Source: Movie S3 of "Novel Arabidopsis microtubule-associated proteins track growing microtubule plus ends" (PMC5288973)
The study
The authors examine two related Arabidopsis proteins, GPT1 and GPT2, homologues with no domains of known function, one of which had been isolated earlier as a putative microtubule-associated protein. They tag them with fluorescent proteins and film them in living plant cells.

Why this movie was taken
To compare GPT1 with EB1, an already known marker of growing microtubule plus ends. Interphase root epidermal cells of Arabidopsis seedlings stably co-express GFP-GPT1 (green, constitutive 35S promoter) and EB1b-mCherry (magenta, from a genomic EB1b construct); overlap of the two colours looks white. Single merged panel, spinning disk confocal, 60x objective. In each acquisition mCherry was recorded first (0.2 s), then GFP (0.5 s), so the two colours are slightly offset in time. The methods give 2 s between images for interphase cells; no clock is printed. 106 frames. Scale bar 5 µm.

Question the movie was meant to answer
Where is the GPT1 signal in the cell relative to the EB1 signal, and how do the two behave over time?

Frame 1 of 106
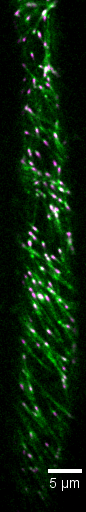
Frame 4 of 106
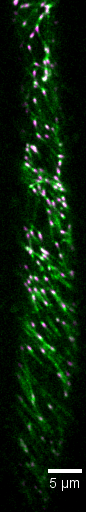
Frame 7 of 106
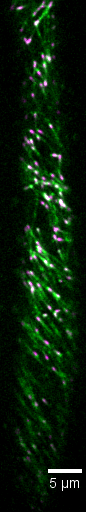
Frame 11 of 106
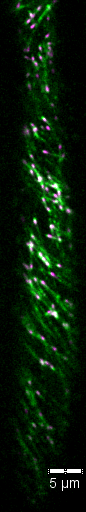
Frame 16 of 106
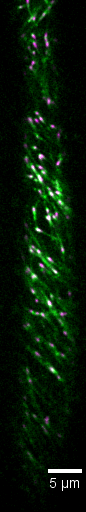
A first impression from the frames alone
GPT1 peaks ahead of EB1b at growing ends. Seen and measured in the notes: mean GPT1 peak is about 0.2 µm ahead of EB1b on tips heading both ways, which excludes fixed misregistration. The 0.35 s between exposure midpoints adds only about 0.06 µm at 10 µm per minute. Established: EB1 peaks slightly behind the extreme tip, and ch-TOG leads it in HeLa cells. Inference: a protein with no known domain occupies a more terminal zone than EB1b, so it may read terminal tip structure or tubulin conformation and not the EB1 site.

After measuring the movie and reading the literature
GPT1's lead over EB1 follows recording order
In this movie the green GPT1 spot sits about 0.2 µm ahead of the EB1 spot on most growing microtubule ends, but the authors show that the lead flips when the two colours are recorded in the opposite order, so most of it comes from the microtubule growing between the two exposures.

The decisive test, swapping the recording order, cannot be run on the supplied files. It is in the source paper, and it goes against the finding's interpretation.

Growing microtubule ends in this one root cell carry both EB1b and GPT1, and the green peak does sit ahead of the magenta one: on 611 of 680 measurable ends, median 0.19 µm, with 69 the other way. It holds for upward (381 of 428) and downward (230 of 252) growth. Averaged profiles give 0.18 and 0.26 µm, so a fixed shift between channels accounts for only about 0.04 µm. The observation stands.

The interpretation does not. mCherry was recorded first and GFP second, so each end had grown before its green image. The first reader allowed only 0.35 s, the distance between exposure midpoints. The Methods state that laser swapping added a time lag, without giving its length. With GFP first, EB1 led by about 0.15 µm. A zone 0.2 µm more terminal would lead in both orders. Combining the two values leaves about 0.03 µm independent of order and about 0.17 µm due to growth between images, which at 10 µm/min needs an inferred delay of about 1 s.

The movie agrees, weakly. The lead rises with growth speed, from 1.12 to 1.72 px across fifths (Spearman 0.25). But the speed estimates repeat poorly (split-half correlation 0.22), the slope suggests 1.4 s and not 1.0 s, and an EB1 site lagging in proportion to growth would give the same trend. Shifting the green movie by one frame moved the peak as expected, so the measurement responds to delay.

Some measurements go the other way. Leading edges keep a positive remainder, +0.06 µm in my data and about +0.08 µm by eye in the paper's plots. GPT1 comets are broader and sit on lattice signal, the differences are below resolution, and the peaks do not show them. A small true difference is neither shown nor excluded. Tubulin movies did not settle it.

The nearest paper opened, besides the source, shows ch-TOG about 100 nm beyond EB1 in HeLa cells with registered super-resolution. The source already mentions that parallel and suggests distinct sites while asking for higher resolution. Offset, control, caveat and speculation are all in print; only the larger count is new. No other movie opened has an EB1 channel. Binding mechanism is untested. Low interest.

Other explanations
(1) Terminal GPT1 zone accounting for the whole 0.2 µm: about 1%; it predicts no sign reversal, and the sign reverses. (2) Small true lead of 0.03-0.1 µm under the delay: about 20%. For: edge intercept +0.06 µm (95% 0.02-0.095), and front half-heights in Fig. 5c,d read by eye at about +0.22 and -0.05 µm, mean +0.08. Against: peaks leave about +0.03 µm, the peak intercept spans zero, the speed regressor is noisy, the size is below resolution, and GPT1's broader comet on lattice signal can move its half-height. (3) Fixed channel misregistration: about 0.04 µm, cannot give a lead in both directions; about 2% as main cause. (4) Saturation or lattice bias: not the main cause; excluding saturated ends changes nothing, and lattice behind the tip would pull green backwards. (5) Tubulin yardstick, indirect: aligned on GPT1, EB1 peaks at -1.34 px and TUB6 falls steepest at +0.25 px in S1 and S6, but at +1.25 px in S2 (GPT2, cotyledon, 27 tracks). A 1 s delay would put GPT1 about 0.2 µm behind the tubulin end, near EB1; this assumes mCherry-first there and compares different plants, so it is only consistent.

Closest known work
PMC5288973 (source; opened): same proteins, same offset, and the reversed-order control. New here: only a larger sample from one movie, track counts and a weak speed test. PMC3520847 (opened at passages): ch-TOG about 100 nm beyond EB1 in HeLa cells, by SIM with bead-corrected pixel shift and chromatic aberration, supported by TIRF; same kind of claim, different protein, half the distance, registered method. PMC10883673, PMC6742484, PMC2761489 (seen in searches only; not opened): EB1 recognition of tip structure or nucleotide state.

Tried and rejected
Speed as a stand-alone proof of delay: rejected, because speed estimates have split-half correlation 0.22 and EB1 maturation predicts the same trend. An earlier regression on single-profile peaks gave slope 0.33 frame (0.15-0.50). Tubulin as a delay yardstick: inconclusive. S4 (eb1 triple mutant) is one grey channel, 273 GPT1 tracks, no offset measurable; its lower apparent speed (1.01 px/frame) was not pursued because its timing was not verified. Corrected from my first version: the Methods do name a laser-swap lag, without a duration. The paper text was opened before the measurements, so my reading was not blind to it.

